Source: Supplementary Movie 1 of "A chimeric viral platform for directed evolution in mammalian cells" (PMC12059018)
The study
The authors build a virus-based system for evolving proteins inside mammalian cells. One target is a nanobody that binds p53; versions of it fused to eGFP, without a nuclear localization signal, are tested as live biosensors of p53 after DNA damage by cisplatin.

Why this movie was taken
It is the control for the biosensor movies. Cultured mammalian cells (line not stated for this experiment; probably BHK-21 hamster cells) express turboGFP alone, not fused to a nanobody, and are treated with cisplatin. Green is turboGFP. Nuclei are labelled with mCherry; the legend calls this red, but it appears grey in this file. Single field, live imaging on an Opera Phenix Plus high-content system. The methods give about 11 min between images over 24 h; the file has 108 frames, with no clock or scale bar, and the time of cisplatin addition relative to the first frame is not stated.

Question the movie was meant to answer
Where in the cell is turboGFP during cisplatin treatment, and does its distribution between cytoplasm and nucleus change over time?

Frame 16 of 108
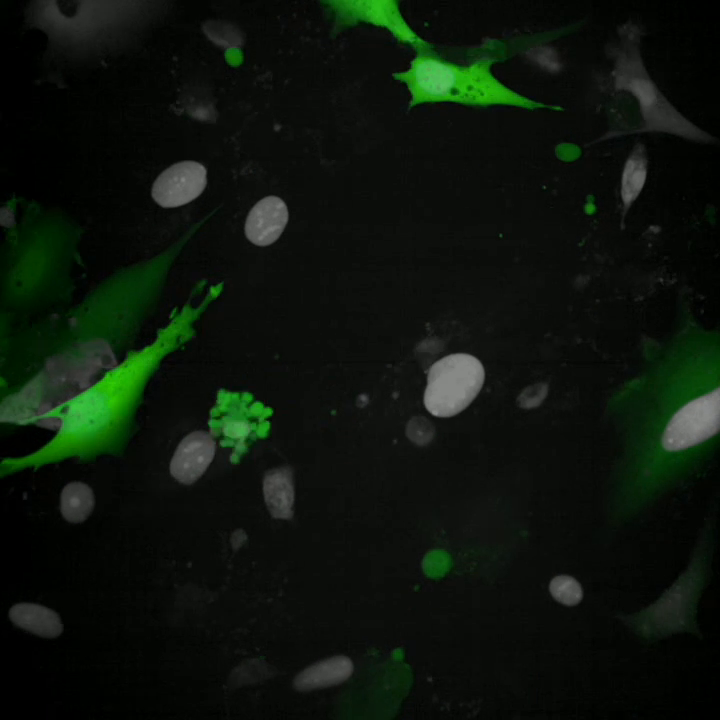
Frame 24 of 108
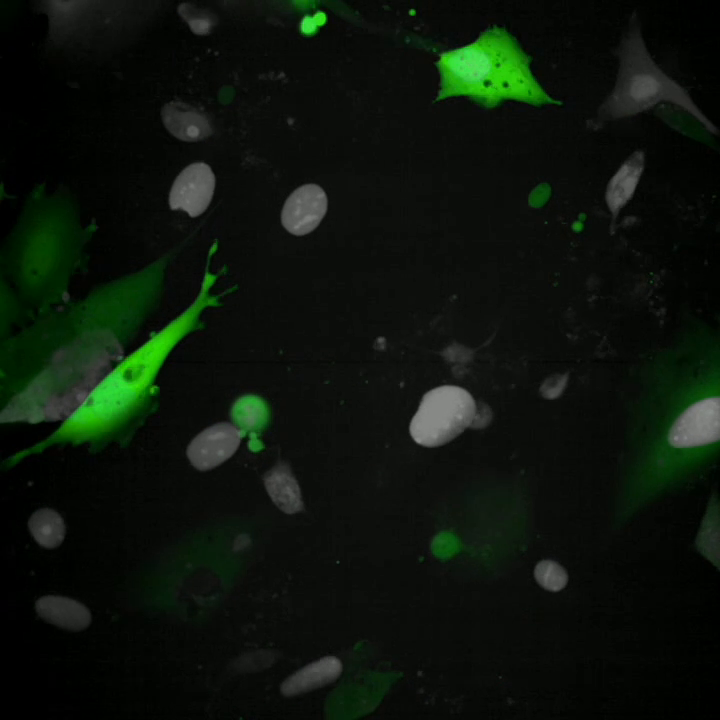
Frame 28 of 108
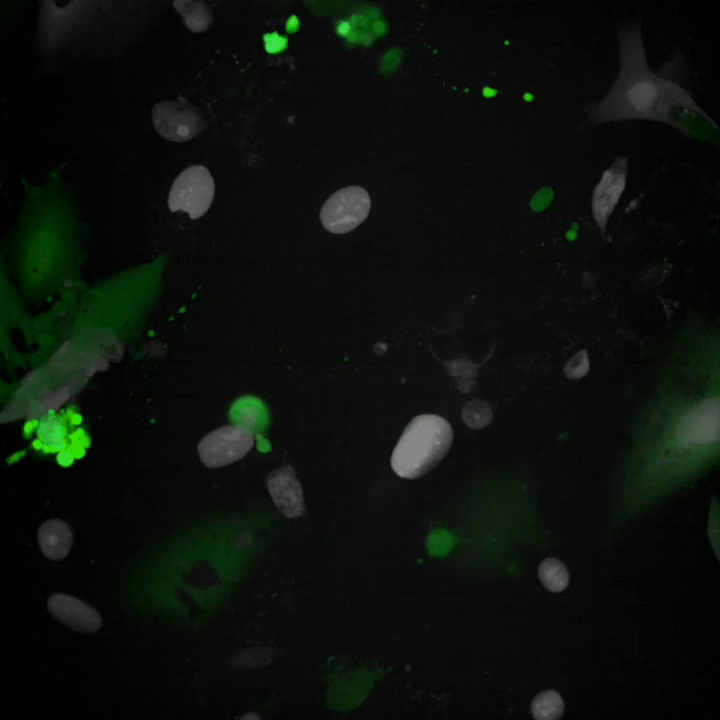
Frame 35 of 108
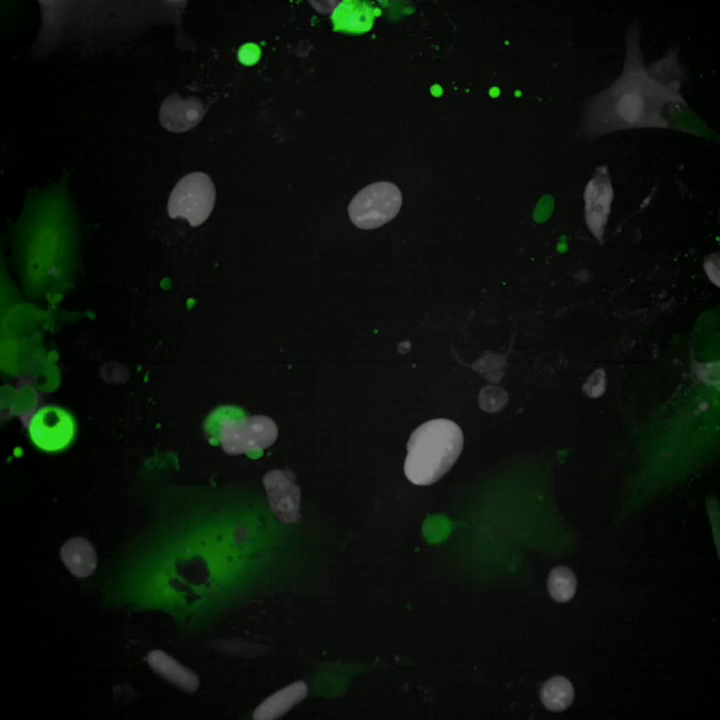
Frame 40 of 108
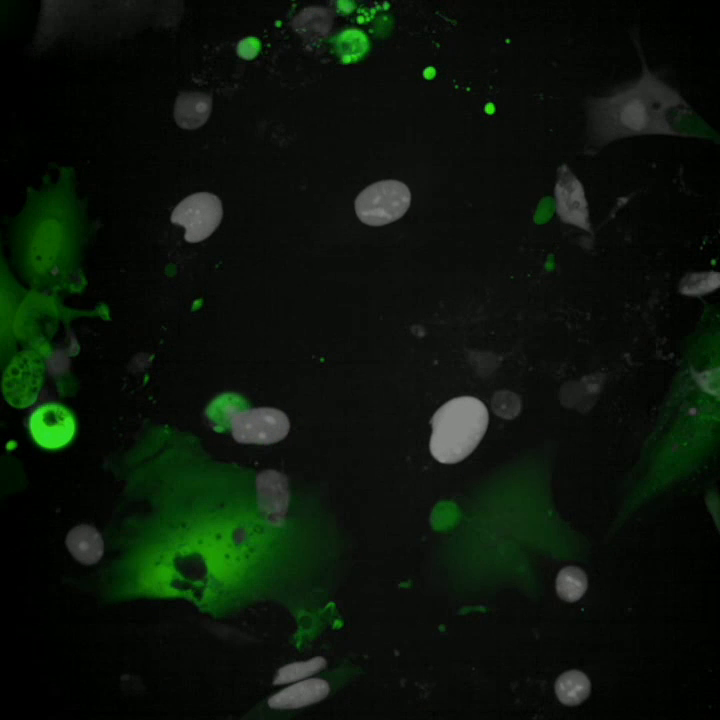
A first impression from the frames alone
A cell that collapsed into blebs stays round for about 13.5 h, then respreads and migrates. Seen: abrupt collapse by frame 16, a round body from about frame 24, a protrusion at 92, a polygon by 98-103 and a moved lobe with trailing strand by 108. Established: blebbing usually suggests apoptosis, but recovery from early apoptosis (anastasis) and reversible contraction are known. Inference: collapse images alone would overcount death. The delay is unusually long, and recovery occurs without any visible change of medium.

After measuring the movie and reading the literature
Collapsed cell respreads hours later, nucleus still shrunken
One of eight cells seen collapsing into blebs, as dying cells do, sat as a small ball for about 13.5 hours and then flattened and crawled, although its nucleus stayed at about one-fifth or less of its former area.

The full event was seen in 1 of 8 collapses that I viewed in three movies. Its cause is untested: there is no caspase or membrane dye and no untreated movie.

In the turboGFP control, a well-spread green cell collapses between two images into a cluster of blebs (frames 15-16). The blebs merge over about seven frames and leave a small round body. Fig. 4g and Supplementary Fig. 8 follow this same cell with an arrow to that point, at 5 h 32 min, then stop.

The round body can be followed through almost every frame, touching one turboGFP-negative neighbour nucleus for much of the time. At frame 90 it puts out a protrusion; by 96-98 it is polygonal; by 108 it has a broad front and a trailing strand and has moved about 80 pixels. Green area goes from 8,910 px before collapse to about 1,900 px when round and 4,115 px at the end. No second cell arrives, so the first reader's main worry is answered. Figure time stamps give about 12.3 min per frame: the round phase lasted about 13.5 h, and 15.1 h passed from collapse to first protrusion.

What the first reader missed is the nucleus. It fell to about 15-22% of its earlier area by two outlines and was still compact at the end. TurboGFP filled it before and is reduced there afterwards, though the overlay rule allows only a bound. Shape and movement came back; the nucleus did not. 'Recovery' is half right.

The likely explanation (inference) is late, incomplete reversal of an apoptosis-like collapse. The main rival is a fatally damaged cell whose cytoplasm can still crawl; cells without nuclei are known to do so. The record ends 3.7 h after spreading starts and cannot separate them.

Against generality, the other seven collapses stayed round, broke up, or regained only points or a lemon shape. Six were followed for less than 15.1 h and the seventh lay in fragments at the edge, so they neither repeat the event nor give a rate.

The paper neither describes nor plots the return. Reversal of blebbing, rounding and nuclear condensation is established, usually after the stress is washed out; the nearest opened case recovers from about 2.5 h after washing (also 32, 33). This is a new case of a known kind. Its new parts, in one cell, are the long delay, no visible change of medium and the still-condensed nucleus. In this cell, at least, the collapse image was not the end.

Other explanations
1. Different cell arrived. For: neighbour overlap at 29-74 hides part of the body. Against: green body with small nucleus visible at both ends and in most frames between, on a smooth path. About 3%.
2. Fatally damaged cell whose cytoplasm can still crawl. For: nucleus stays condensed; abstracts report that enucleated cells migrate (PMC12341899) and that large vesicles without a definable nucleus behave like cells (PMC11906356), a check. Against: nothing in the pixels. About 28%.
3. Non-apoptotic reversible contraction or detachment. For: blebs merge within about 7 frames. Against: lasting nuclear shrinkage. The look of the other collapses is the same, but their cause is equally untested. About 12%.
4. Held on or inside the neighbour, then released. For: in contact with it from 16 to about 80, spreads after separating. Against: the neighbour's cytoplasm cannot be seen. About 5%.
5. Focus or display artefact. Does not explain the shape change: neighbour nucleus and debris stay sharp. The rise in total green (about 133,000 to 310,000) may be the body sinking into the focal slice; not read as synthesis.

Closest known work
Nearest opened paper: PMC12877012, 661W cells tracked live from rounded and blebbed to normal shape as early as 2.5 h. Same: single-cell reversal of blebbing and rounding. Differs: staurosporine or hypoxia was removed, recovery was fast, and function returned.
PMC10329692 (opened): SH-SY5Y recover from blebbing and nuclear condensation after ethanol washout, not after cytochrome c release; nuclei returned to normal in the related lines.
PMC6170572 (passages): anastasis review listing reversal of blebbing, shrinkage, nuclear condensation and fragmentation, mostly after washing.
PMC9942801 (abstract only): 70-85% of HeLa cells survive direct caspase-3 activation at doses that kill 15-30%; notes many reports of survival after drugs or radiation.
PMC12341899, PMC11906356 (abstracts only): movement without a nucleus, for rival 2.
Left as new, in one cell: the half-day round phase, no visible medium change, and a nucleus that stays condensed while the cell spreads. My searches were few, so absence from print is weak evidence.

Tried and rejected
First backward tracker lost the body at overlaps; replaced by opening plus adaptive thresholds. Otsu nuclear outlines at frames 20-79 are unreliable (values from 56 to 1,030 px) and are not used. The half-maximum check gives a somewhat smaller fall than Otsu, so 'one-sixth' became 'about one-fifth or less'. Integrated mCherry is not used: the paper labels that channel saturated. Integrated green rejected as a measure of synthesis. Strong claim of nuclear exclusion of turboGFP reduced to a bound. Automatic search for collapses returned many hits from movement and start-up shifts and was not fully checked by eye, so 8 is a count of viewed events, not a census. Movie 3 round cell A was already round at frame 1, reaches only a lemon shape (1,843 to about 2,600 px): not counted. Whole-frame phase-correlation shifts were noisy, not used.

